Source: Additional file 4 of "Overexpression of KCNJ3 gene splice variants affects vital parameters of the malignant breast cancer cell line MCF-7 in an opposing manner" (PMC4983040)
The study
KCNJ3 encodes GIRK1, a subunit of G-protein activated inwardly rectifying potassium channels. The authors made MCF-7 lines stably overexpressing one of three GIRK1 splice variants (GIRK1a, GIRK1c or GIRK1d) fused to eYFP, or eYFP alone as control, and compared adhesion, proliferation, wound healing, invasion, motility and angiogenesis.

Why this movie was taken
It is one of three wound healing movies (eYFP control, GIRK1a, GIRK1d); this one shows cells overexpressing GIRK1d, a shorter variant. A confluent monolayer was scratched in a straight line with a pipette tip, washed once to remove debris, and given growth medium. The file is a single greyscale transmitted-light panel (apparently phase contrast), with no fluorescence shown. The methods give one image per hour over 72 h; the file has 72 frames. No clock or scale bar is visible in the frames supplied.

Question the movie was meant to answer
How do the edges of a scratched monolayer of GIRK1d-overexpressing MCF-7 cells behave over time, and does the width of the gap change?

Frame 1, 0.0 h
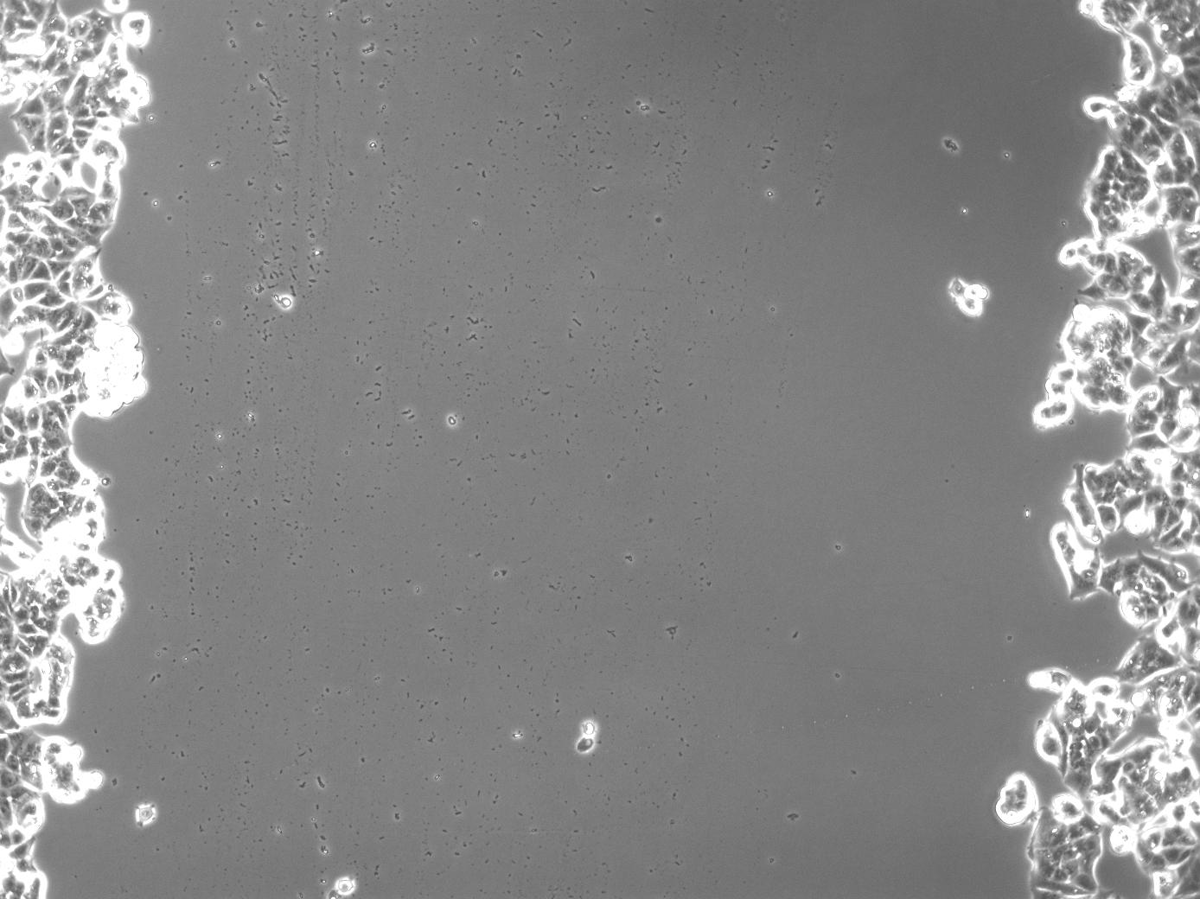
Two sheets of MCF-7 cells, a luminal breast cancer line that keeps much of its epithelial character, face each other across a fresh scratch. In other work, E-cadherin junctions hold these cells together, so they usually fill a wound slowly as a cohesive sheet: edge cells lose neighbours on one side, extend actin-driven lamellipodia, grip the substrate through integrins and pull on followers. Division adds cells too, and over 72 h it could contribute to closure alongside migration.

The experiment asks whether excess GIRK1d alters this. GIRK channels pass potassium and can shift membrane potential and cell volume, both linked to motility, but GIRK1 generally needs partner subunits to form functional surface channels, so a short variant might act by changing channel assembly. Nothing here reports its expression or any current.

The system is now just wounded. Behind both margins, cells remain flat, polygonal and tightly packed, while many edge cells are rounded and phase-bright, and one margin carries a thick clump, probably sheet torn loose and rolled back. The opposite margin is looser, with clefts between clusters. Only a few rounded cells and small remnants, some in tracks along the scratch, occupy the gap. Broad lamellipodia are not evident, so the edges look damaged rather than advancing.

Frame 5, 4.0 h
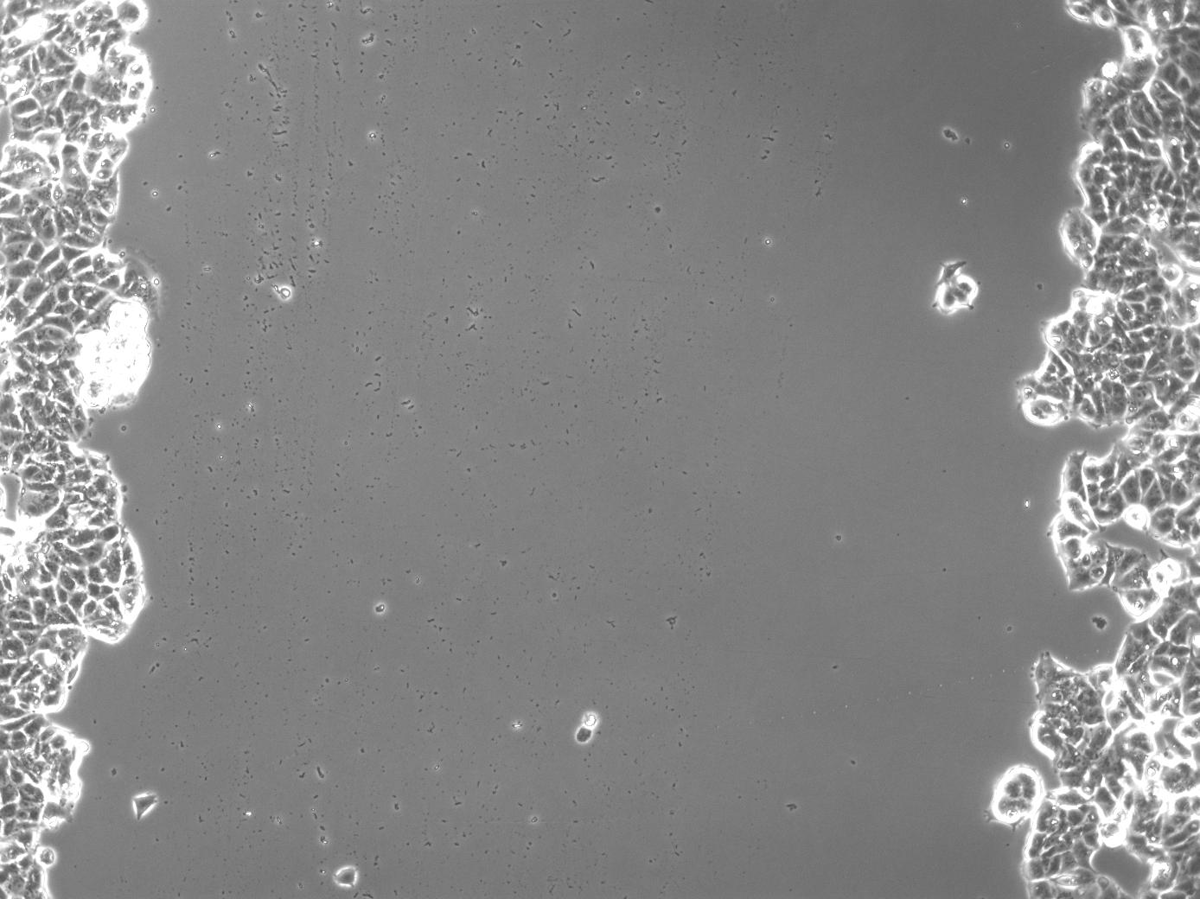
The wounded edges are repairing themselves before any real closure. Over the first 2 to 3 h, most of the rounded, phase-bright cells flatten and rejoin their neighbours, so their rounding was mostly reversible detachment rather than death. Several clefts in the looser margin narrow or fill as clusters merge into a continuous polygonal sheet, probably through integrin re-adhesion, actin-driven spreading and renewed E-cadherin contacts.

Both fronts bulge slightly into the gap, but most of it remains open. Re-spreading of existing cells could account for much of this gain, and 4 h is short for division to add much. One thin, flat lamella now reaches out beside the thick clump, which itself has not dispersed. Elsewhere the front stays smooth and cohesive, without obvious leader cells.

In the gap, the small island near the looser margin flattens and grows pointed protrusions, and a lone cell turns angular, so the bare surface supports attachment. Whether GIRK1d affects this recovery needs the control movie.

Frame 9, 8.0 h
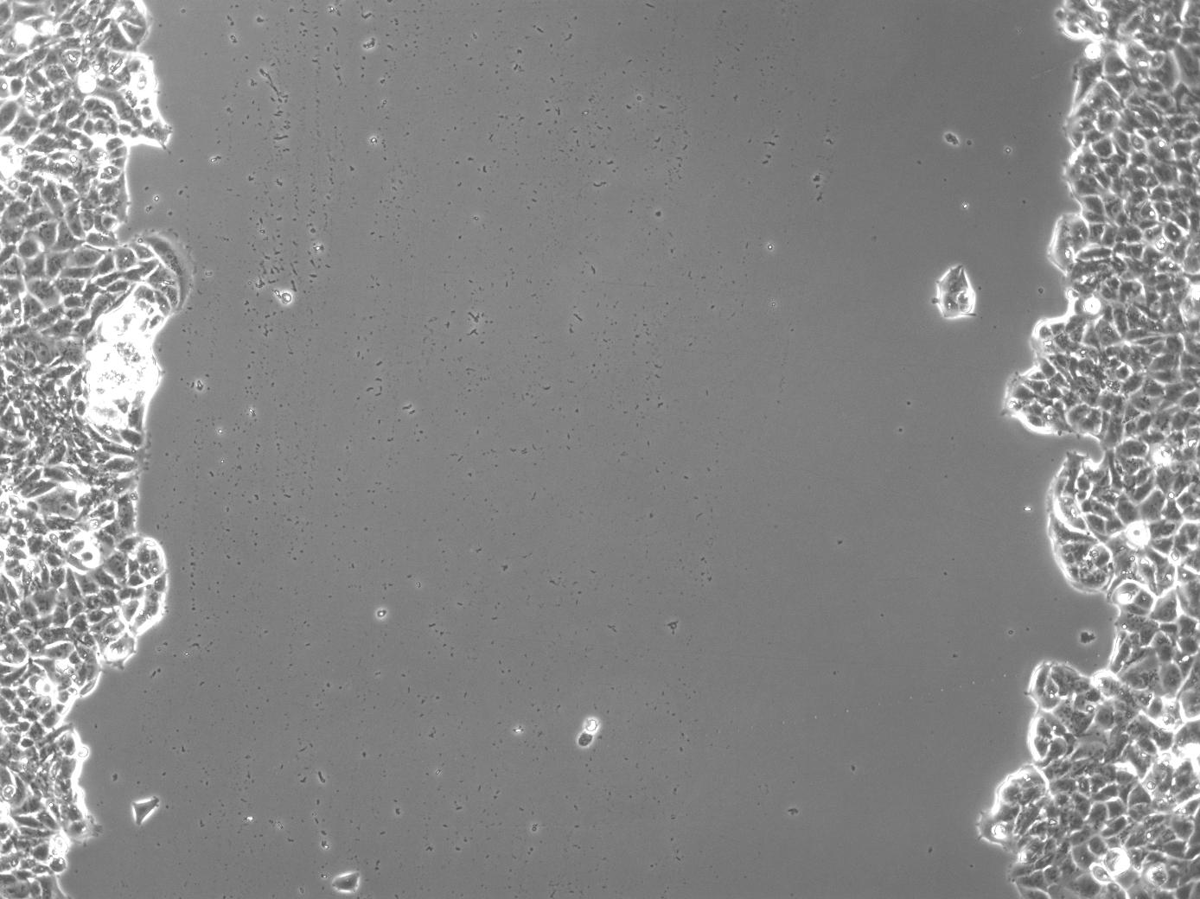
The sheets are now shifting from mending themselves to slow collective advance. In the looser margin, the internal cleft and a hole farther along close by about 8 h, and the rounded cluster at its edge merges into the sheet by about 6 h. Neighbours probably spread over the bare patches and rebuild junctions, restoring continuity for transmitting traction.

Both fronts gain a little ground, unevenly. The opposite margin gains most beside the clump, where cells fill a deep notch and the broad, thin lamella pushes farther out. The clump elongates along the edge but stays thick. On the looser side, lobes creep forward while a smooth-edged recess between them barely moves; tension from an actin cable could hold such an edge, but actin is not visible.

The gap island flattens into a compact polygon, while lone cells stay almost in place, so attachment alone does not produce much migration. One rounded cell within the looser sheet stays round for all 4 h, long for a normal mitosis; division's contribution remains unresolved.

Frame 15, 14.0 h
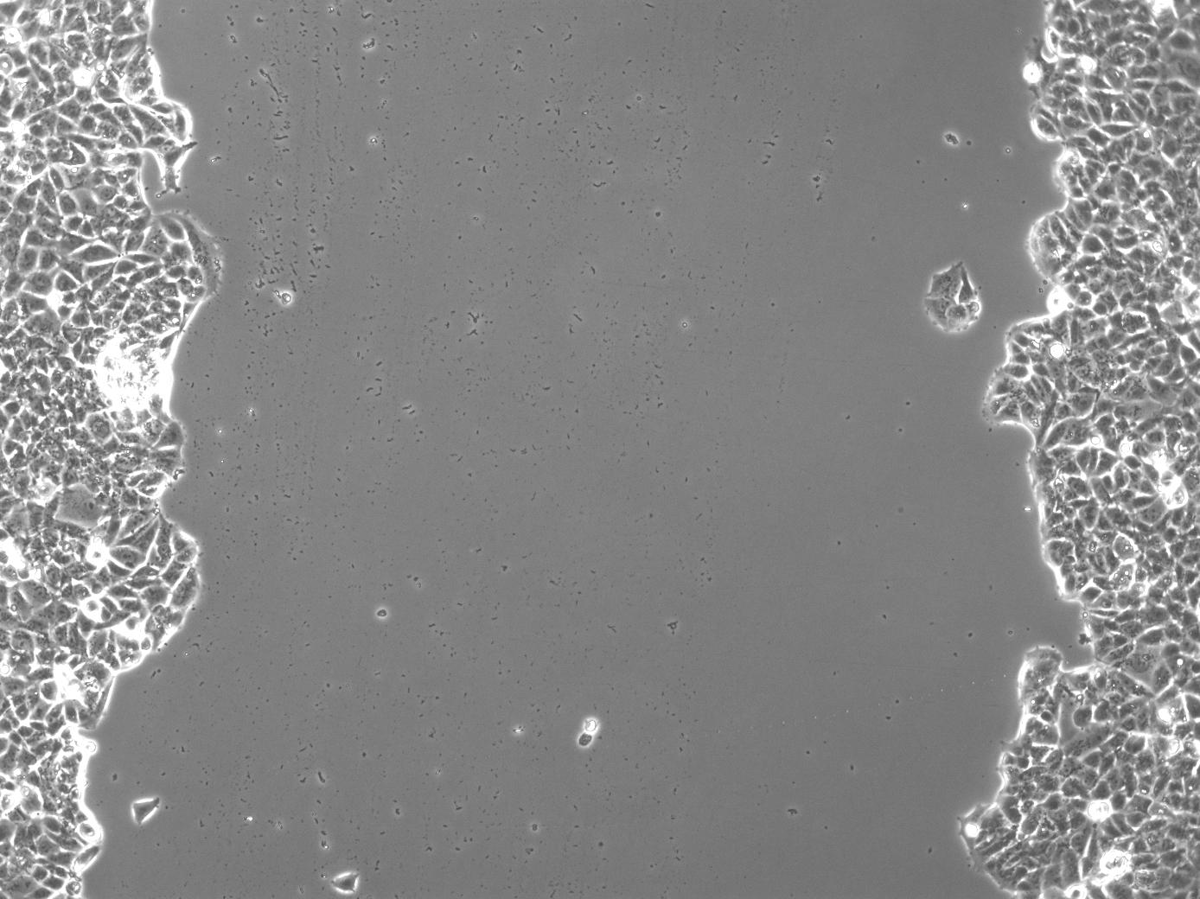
Both sheets are now in sustained, slow collective advance, still as intact epithelia. Cells in the lobe beyond the clump become larger and elongate toward the gap as its front moves steadily outward, consistent with edge traction passing through junctions to followers; spreading probably supplies part of the gain. The broad lamella also advances with the sheet behind it.

The clump shrinks into a compact mound while flat cells occupy the ground at its ends, so it probably supplies cells to the monolayer, though some may lie hidden beneath it. On the looser side, cells fill the narrow cleft below the forward lobe by about 11 h, while the lower recess narrows but stays open. Near the opposite lamella, one edge cell stretches out on thin processes yet remains attached.

In the gap island, a cell rounds by 11 h and re-flattens by 13 h, and the island ends broader: probably a division, though daughters are not clearly resolved. Isolated cells still hardly move, so closure depends on the sheets, and most of the gap remains.

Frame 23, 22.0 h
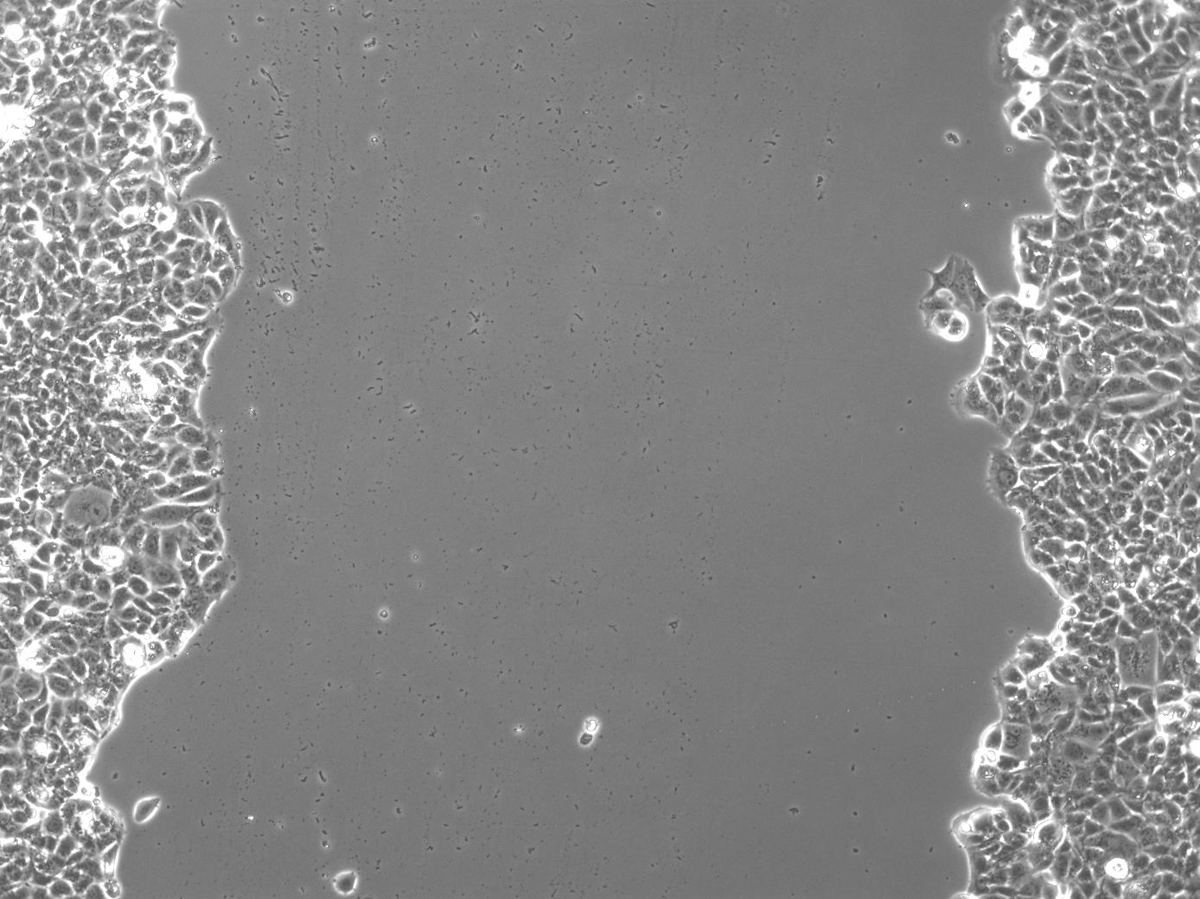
The sheets keep closing the gap as cohesive epithelia, narrowing it by about 7%, and the front beside the clump evens out as lagging stretches catch up. The notch between its two lobes fills, and by 21 to 22 h cells there are long and lie across the margin. Elongation toward free space suggests they are under tension from cells ahead, though crowding from behind could also push them.

The clump thins but hardly moves, while flat cells now occupy several rows between it and the edge. This strengthens the view that it feeds the monolayer. The stretched edge cell is drawn back into the sheet.

In the upper lobe a thick bright rim surrounds a smooth, featureless interior at 19 h, smaller at 20 h and gone by 21 h. This is probably a brief opening between cells, resealed as neighbours spread, rather than a cell in mitosis. In the island, two compact cells lie pressed together from about 16 h and stay bright-rimmed through 22 h. Six hours is too long for mitotic rounding, so they are more likely thick, closely joined cells, perhaps the products of a division. The island barely moves; the looser sheet reaches it by about 18 to 19 h.

Progress remains uneven, with the lower margins lagging, and most of the gap is still open.

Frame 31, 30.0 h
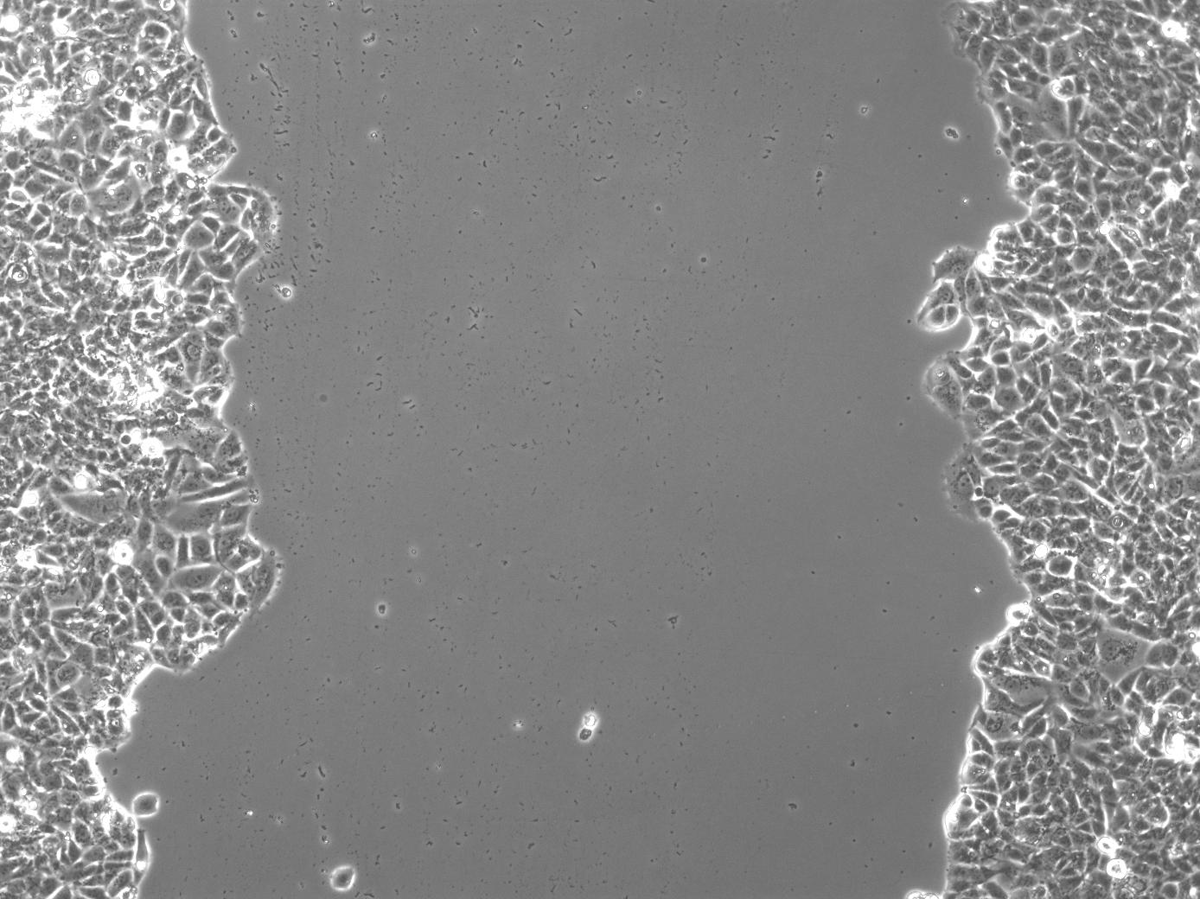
Closure continues as slow collective advance, with both sheets intact and the gap narrowing by about 7%. Large, thin cells now front two lobes of the looser sheet and move outward with tightly packed cells behind them. They resemble leader cells, with lamellae probably pulling through junctions, though crowding from behind could also push them. The deep recess farther along partly fills, while the opposite margin advances most at its two lobes, each now edged by a thin lamella.

The island's compact pair slowly flattens, showing a clear border from about 24 to 25 h; these are two separate, adjoining cells, though the movie does not show them arising from one. The island stays nearly in place as the sheet joins it at one end, leaving a smooth, concave bay alongside. In the upper lobe opposite, an edge cell is spherical at 27 h, with a dark spot at its centre, and the ground is flat again by 29 h, consistent with mitosis.

Lone cells still hardly travel; one spindle-shaped cell shortens to a smooth oval as the lower margin reaches it at about 29 h. Without the control, no step can be attributed to GIRK1d.

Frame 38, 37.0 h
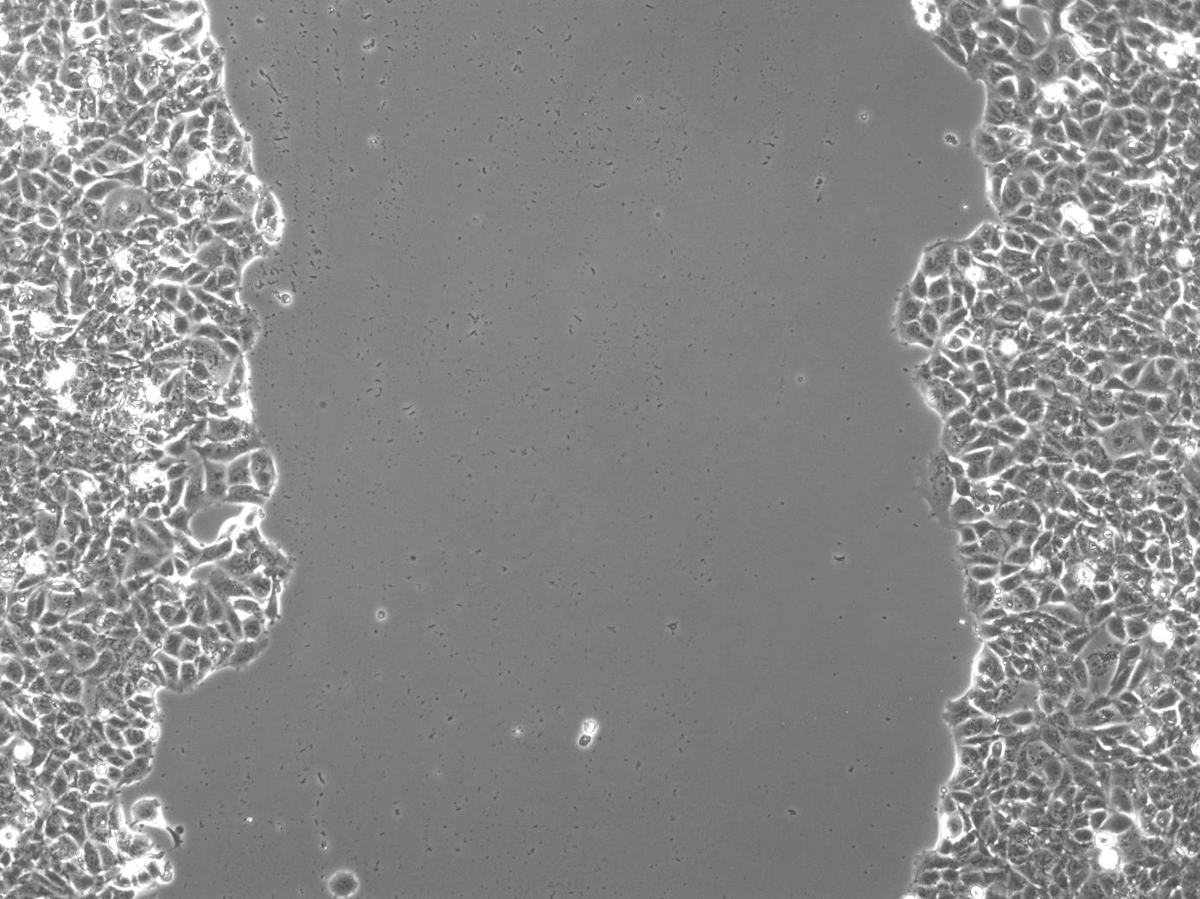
The looser sheet absorbs the island by about 36 to 37 h: cells fill the bay beside it, and island and sheet become one lobe of compact polygonal cells. The island's front edges outward only as it becomes integrated, having barely moved while isolated, which fits advance driven by traction and crowding shared through junctions. The middle lobe keeps its flat, lamella-bearing cell. Near the opposite lower margin the oval lone cell is also joined, as a slender sheet cell reaches it from about 34 h.

The once-clumped sheet gains less and begins to open behind its edges. In its lower lobe the broad, thin cell at the tip contracts into a bright, rounded mass at 33 to 34 h, while a smooth-rimmed opening appears a few cells behind it. That opening narrows through 35 and 36 h as neighbours spread over it. A second, larger one opens between stretched cells nearby at 37 h. Cells probably parted under tension, though rounding or loss of a cell could also open them.

In its upper lobe the broad lamella withdraws by about 34 h, leaving a smooth-edged cell and an almost stalled tip. The gap narrows by about 6%, and isolated cells still do not cross it.

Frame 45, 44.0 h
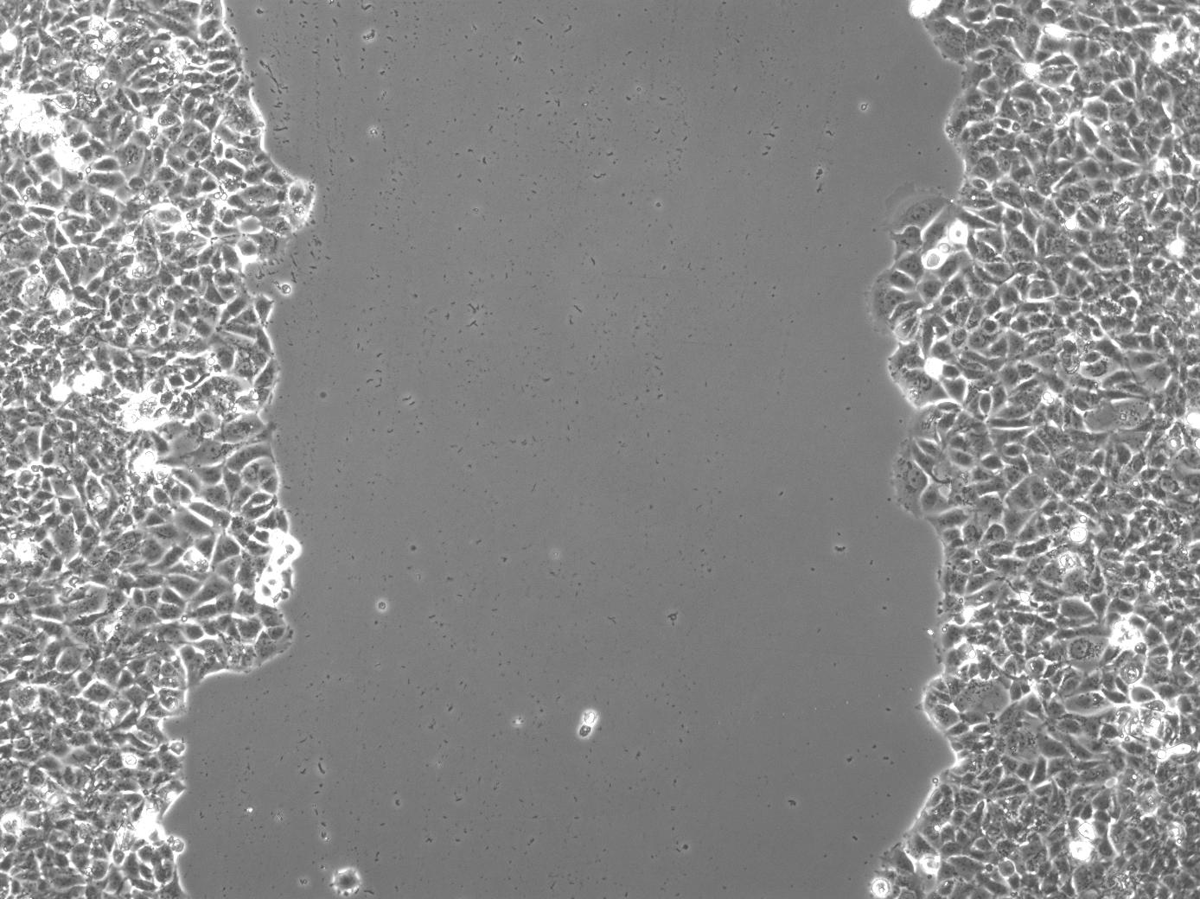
The sheets reseal a break and keep advancing together, narrowing the gap by about 5%. In the once-clumped sheet, the opening shrinks to a slit by 38 h and is all but gone by 39 h. Its flanking cells probably spread across and rejoined, so any parting under tension was brief. A smaller one forms under this sheet's upper tip at 42 to 43 h and is still open at 44 h.

The upper tip, nearly stalled before, moves out as a narrow point, and the lower margin fills in. From about 41 h, bright, rounded cells gather at the edge of the lower lobe, forming a cluster by 44 h. They could be dividing, losing adhesion or dying, or be floating cells that settled there; their fates are not resolved.

Across the gap, the lobe that absorbed the island leads again. An edge cell there is a bright sphere at 40 h and a bright pair at 41 h, and the front is largely flat again by 44 h, so division probably adds cells at the margin. Large, thin cells spread broad lamellae from this lobe by 44 h, consistent with renewed traction, while compact neighbours remain attached behind. The middle lobe's lamella-bearing cell persists. Closure remains collective.

